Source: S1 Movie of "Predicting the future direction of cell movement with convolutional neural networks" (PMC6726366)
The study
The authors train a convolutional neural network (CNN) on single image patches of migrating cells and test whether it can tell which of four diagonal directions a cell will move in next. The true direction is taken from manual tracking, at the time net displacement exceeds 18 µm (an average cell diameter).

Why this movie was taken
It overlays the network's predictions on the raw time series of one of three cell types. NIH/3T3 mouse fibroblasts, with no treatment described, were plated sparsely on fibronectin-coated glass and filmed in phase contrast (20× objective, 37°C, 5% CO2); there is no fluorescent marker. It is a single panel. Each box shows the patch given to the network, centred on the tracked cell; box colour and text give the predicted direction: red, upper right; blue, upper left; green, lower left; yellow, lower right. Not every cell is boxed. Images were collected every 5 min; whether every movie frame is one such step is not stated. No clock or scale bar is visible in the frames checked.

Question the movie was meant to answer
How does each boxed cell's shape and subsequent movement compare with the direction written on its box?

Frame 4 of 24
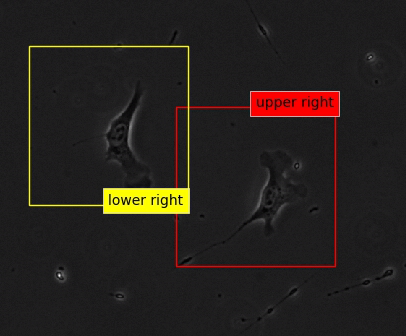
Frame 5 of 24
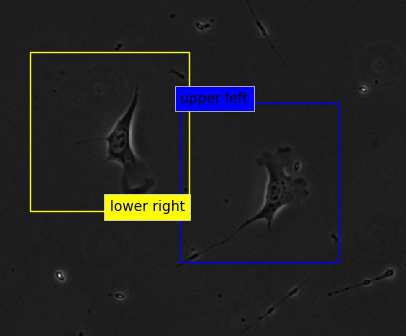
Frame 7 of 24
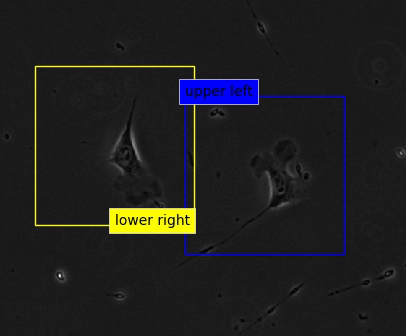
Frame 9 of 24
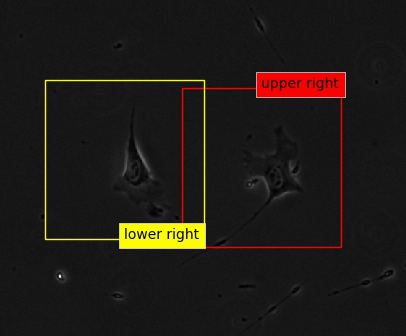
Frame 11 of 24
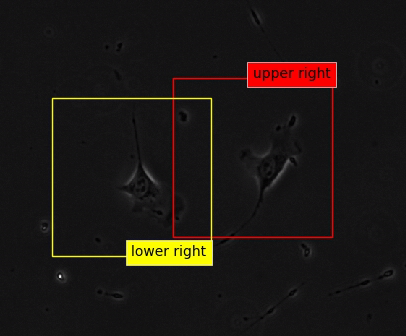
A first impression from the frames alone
The tail swelling slides along its own track rather than following the body, then stops as the body turns off axis. Seen: the swelling hardly moves in frames 1-3, slides by similar steps from about 4 to 9, slows at 10-11 and then stays put until the neighbour's arm arrives. At 8-10 the body drifts left while the swelling still moves rightward and up along the strand, so it is not simply towed with the body. The stop coincides with the body's swing and the bend in the tail. Inference: material is carried or reeled along an attached strand, and a mid-tail adhesion may halt it. A swelling that is a contracting blob of tail cytoplasm is another reading. The strand's far end staying put argues against whole-tail slippage.

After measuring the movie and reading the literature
A retracting fibroblast tail stalls partway
A dark swelling that seems to slide along a crawling fibroblast's tail is best read as the tail's own end pulling in: it leaves a thin thread behind, moves independently of the cell body, and then stalls partway for a reason this movie cannot settle.

What cannot be settled comes first. No label or drug is available, so adhesion and contraction are untested, and the cause of the stop rests on one event.

A crawling fibroblast drags a thin tail that must eventually come off the glass. The right-hand cell's tail carries a dark, bright-rimmed swelling. Its motion is real: it creeps for three frames, then advances 6.4-9.8 px per frame to frame 10, and sits within about 1 px in frames 16-19, while a fixed speck shows no drift. Between, box lines hide it in several frames, so the reported gradual slowing is unresolved.

It is not rigidly towed. From frame 3 to 10 it travels 50 px along the strand, the body 17.5. Early steps are similar; from frame 7 the body nearly stops along the strand while the swelling continues. The path between them shortens from about 112 to 87 px, then lengthens to 127 as the body leaves the parked swelling.

The interpretation needs changing. The swelling does not begin mid-strand: it is the tail's end. In frame 2 nothing is visible beyond it, apart from a few pixels hidden by the box line, and the thread behind appears only as it moves away, inside the old footprint. The 'far end that stays put' is best read as a retraction fibre left on the glass.

The first reader tied the stop to the body's swing and a bend. The bend is old: 24 degrees at x=225 in frames 1-3, and that point hardly moves while the body swings. The swelling parks just past it, which is compatible with the mid-tail adhesion that the reader proposed. But evidence against the bend as cause is as strong: a gentler bend was passed without slowing, about a fifth of the tested path is strongly bent, and the S4 tail pauses with no comparable bend visible.

Across the three NIH/3T3 tails examined, 3 of 3 show a bead moving inward and 2 of 3 pause, 1 of those 2 at a clear bend. The neighbour's tail did not pause and vanished by frame 14; the S4 pause rests on four time points, with a last step within error.

The paper treats trailing edges only as image features; its figures show such tails without comment or plot whole-cell measures. Irregular fibroblast tail retraction is known, most closely in PMC10881163. What remains is one descriptive case of a tail end stalling near an old bend: ordinary retraction, modest interest.

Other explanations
1. Material or membrane bulge carried along an intact, longer strand (the first reader's main reading): about 10%. For: thin strand on both sides later. Against: terminal at the start, strand behind seen only afterwards.
2. Towed rigidly by the body: about 2%. Against: 25 px path shortening and near-zero body motion along the strand at frames 7-10. For: similar steps in frames 2-6.
3. Migrasome or other membrane swelling moving on a fibre: about 3%. For: small swellings can move on retraction fibres. Against: large, elongated, terminal; mature ones are described as largely stationary. No marker.
4. Cause of the stop, separate from the above: bend or attachment there about 35%; loss or redirection of pull as the body turns and later moves off about 30%; exhaustion of contraction or unknown about 35%. The body starts its leftward drift at frame 9 before the stop and the swelling kept its speed, which speaks against an immediate effect of the turn, not against a delayed one. The bend itself is not new at the stop.
5. Drift or overlay artefact: under 2%.

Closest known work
Nearest opened: PMC10881163: fibroblasts, NIH3T3 included in its data, retract a narrow tail irregularly and abruptly, often passively on adhesion release. Same kind of event; no swelling, fibre or stall site tracked. What is left as new is only the description of one tail end advancing steadily and stalling near an old bend.
PMC9755580 (opened): stick-slip rear retraction of rat fibroblasts on narrow lines; no mid-tail stall site.
PMC9950420 (opened): membrane swellings form on retraction fibres, and small ones move along them; different object.
PMC5674152 (opened): migrasomes are integrin-bound, largely stationary tether points of retraction fibres; supports point anchoring only.
PMC6168249 (opened): actin blobs travel in fly dendrites and stall at branch sites; analogy only.
From memory, not tested: Chen 1981 on fibroblast trailing-edge retraction; the search did not return it.

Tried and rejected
The bend as proven cause of the stop: downgraded after a check (gentler bend passed, about 20% of path strongly bent, S4 pause without a clear bend). Whole-tail slippage: rejected, mid-strand at x=224 moves at most about 0.7 px in frames 1-8. Drift: rejected. Fixed-path kymograph was spoiled by box lines and not used for numbers. Darkness beyond the swelling in frame 1 was confounded by the box edge, so frame 2 was used. An early S4 track jumped on an overlay frame (y 432 at file frame 6 against 424 at 4); raw frames only were used, and S5 agrees. Pixel size from scale bars was inconsistent, so distances stay in pixels. Phase correlation never ran because the script failed at frame 20. A search for stalls at kinks found nothing relevant.

